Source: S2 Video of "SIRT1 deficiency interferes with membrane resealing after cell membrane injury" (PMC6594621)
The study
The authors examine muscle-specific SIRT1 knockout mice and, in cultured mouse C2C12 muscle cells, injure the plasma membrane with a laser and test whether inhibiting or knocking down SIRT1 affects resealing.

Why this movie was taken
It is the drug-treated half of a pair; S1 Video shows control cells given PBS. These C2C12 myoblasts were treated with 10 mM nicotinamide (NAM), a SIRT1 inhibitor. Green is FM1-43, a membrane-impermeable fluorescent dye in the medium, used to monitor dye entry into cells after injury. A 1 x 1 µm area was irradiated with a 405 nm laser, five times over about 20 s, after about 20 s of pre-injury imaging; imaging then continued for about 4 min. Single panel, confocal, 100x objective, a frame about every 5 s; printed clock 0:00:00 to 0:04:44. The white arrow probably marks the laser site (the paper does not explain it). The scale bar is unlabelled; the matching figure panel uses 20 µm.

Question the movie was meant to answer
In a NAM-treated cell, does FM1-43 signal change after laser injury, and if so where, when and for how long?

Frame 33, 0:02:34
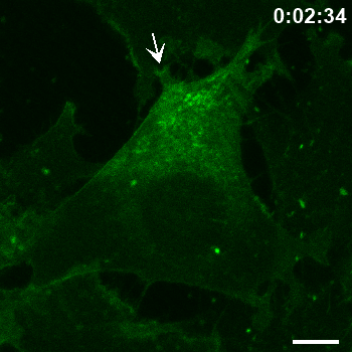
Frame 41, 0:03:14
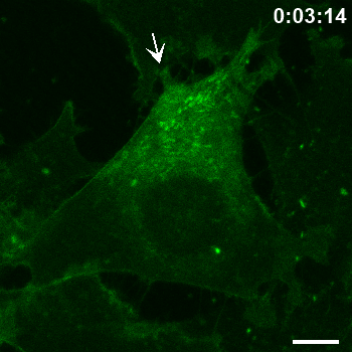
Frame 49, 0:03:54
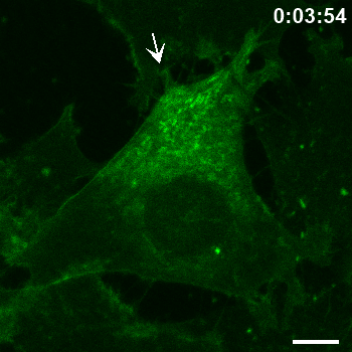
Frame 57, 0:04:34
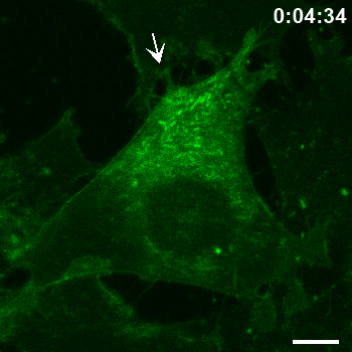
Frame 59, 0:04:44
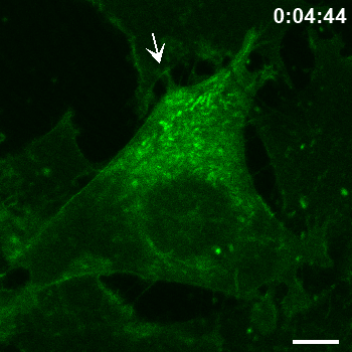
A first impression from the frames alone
Late dye follows the nuclear border and leaves the wide left lobe dim. Seen: after 2:34 stain lines both flanks of the nucleus, forms a thin line on its lower-left border, and lights patches beneath it by about 4:09-4:44. Much of the left lobe stays darker, although parts of it are no farther from the wound in a straight line. Inference: simple spread by distance does not predict this order. Either the perinuclear zone holds more bindable membrane or is thicker, or dye travels within the continuous ER and nuclear envelope. The second would mean dye can spread after the wound seals, which bears directly on how a late rise in FM1-43 is read as leakage.

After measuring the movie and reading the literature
Leaked membrane dye stains nucleus surroundings over lobe
In one laser-wounded muscle cell, entering dye ends up several times brighter around and beneath the nucleus than in a side lobe equally far from the wound, but where timing could be measured it came no sooner, which points to unequal staining capacity or depth, not measured here, more than to a special route.

What is untested comes first. Nothing in these movies marks the ER or measures cell thickness, so neither a membrane-density nor an ER-route cause can be shown, and three simple diffusion models I tried did not reproduce the brightness ratios.

What is seen: in this one NAM-treated cell, dye lines the nucleus and appears beneath it while the left lobe stays dim. At matched path length, 52 of 52 lobe blocks are below the perinuclear median. At 160-180 px the medians are 3.3 and 26.5 grey levels, and the outer lobe gains about as much as uninjured neighbours. The lower-left nuclear line is a real peak, growing from 21 to 74. Of five other movies, S4 clearly shows a late nuclear line, S10 is ambiguous and three cannot test it. None could test the lobe contrast.

The reader's claim that distance does not predict the pattern is right for brightness: uniform spread in this outline predicts a lobe/perinuclear ratio of 0.81-0.92, against a measured 0.51 falling to 0.14. For order it is not supported where it can be tested. Threshold times do make the lobe look late, but a dim region crosses a threshold late anyway. Comparing curve shapes, lobe delays from 115 to 180 px were within 10 s of zero, with errors of about 25 s. Delays of 20-60 s added to the real lobe curves were recovered. Beyond 180 px the lobe is too dim to time.

I infer that the lobe is thinner and poorer in membrane, the reader's first alternative. Within it, pre-injury signal is higher where gain is lower (Spearman -0.52), but that also tracks distance. Because even a graded lobe fell too gently in the model (0.71 to 0.43), capture of dye on the way is a serious rival. The ER and nuclear-envelope route is not excluded. The nuclear line lagged or matched neighbouring cytoplasm on most of the left side and led on the lower side, where moving bright material spoils the fit.

Spread after sealing is not shown: whole-cell and near-wound signal still rise at the end.

Fig 3b shows this cell and Fig 3d a stained nuclear edge; the passages read do not discuss the pattern. The nearest opened paper, PMC7432481, states the internal-binding principle. What remains new is a one-cell spatial comparison, a caution for whole-cell FM1-43 readings.

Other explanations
1) Capture by membrane-rich cytoplasm so the outer lobe is starved or late: about 20%. For: the ratio falls more steeply than my graded model. Against: no delay in the measurable inner lobe. Untestable beyond 180 px. 2) Preferred travel inside ER and nuclear envelope: about 12%. For: late nuclear line in S2 and S4. Against: rim delays vs neighbouring cytoplasm were mixed. On the left they were +57, +25, 0, -2.5 and +42 s; on the lower side -22.5, -2.5, -42.5, -7.5, -42.5 and -80 (a fit limit), which taken alone would favour an early rim but overlap bright moving material. In S4 cytoplasm fills first. 3) Outer lobe is another cell: about 5%; the authors outline it as the same cell and gain falls continuously 18, 10, 4. 4) Focus, scaling or bleaching: about 3%; neighbours and empty background do not show the pattern. Spread after sealing: not shown. Whole-cell rise was 12.1, 8.9, 8.1, 7.4 units/min, and near-wound 8.5/min at the end, which fits continuing entry but could include slow binding.

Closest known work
Nearest opened: PMC7432481 (FM1-43 passages), laser injury of FSHD myoblasts, stating that FM1-43 fluorescence rises as it binds internal membrane. Same assay and principle. Left as new: a single-cell comparison of lobe and perinuclear gain and timing at matched distance, not seen in the passages read. PMC6538584 (opened): FM4-64 colocalises with an ER dye in hair cells, but by endocytosis without wounding. PMC1624827 (opened): FM1-43 reports outer-leaflet changes after nanosecond pulses, not internal spread. PMC4302650 and PMC4992861 (not opened, abstract openings only): dye entry as repair readout. Nine searches of titles and abstracts found no closer paper, which does not show absence.

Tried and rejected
Threshold onset times (+2 levels) gave rim 84 s vs lobe 134-184 s, against my reading; they depend on amplitude and were replaced by curve-shape timing. The 180-200 px lobe fit hit its limits (CI -80 to +80 s). Three simple diffusion models failed to reproduce the ratios. A first run of these tests returned nothing and was repeated. Rim delays were mixed. The whole-cell correlation of pre-injury signal with gain was weak (-0.28). S8 is too display-saturated for the rim.

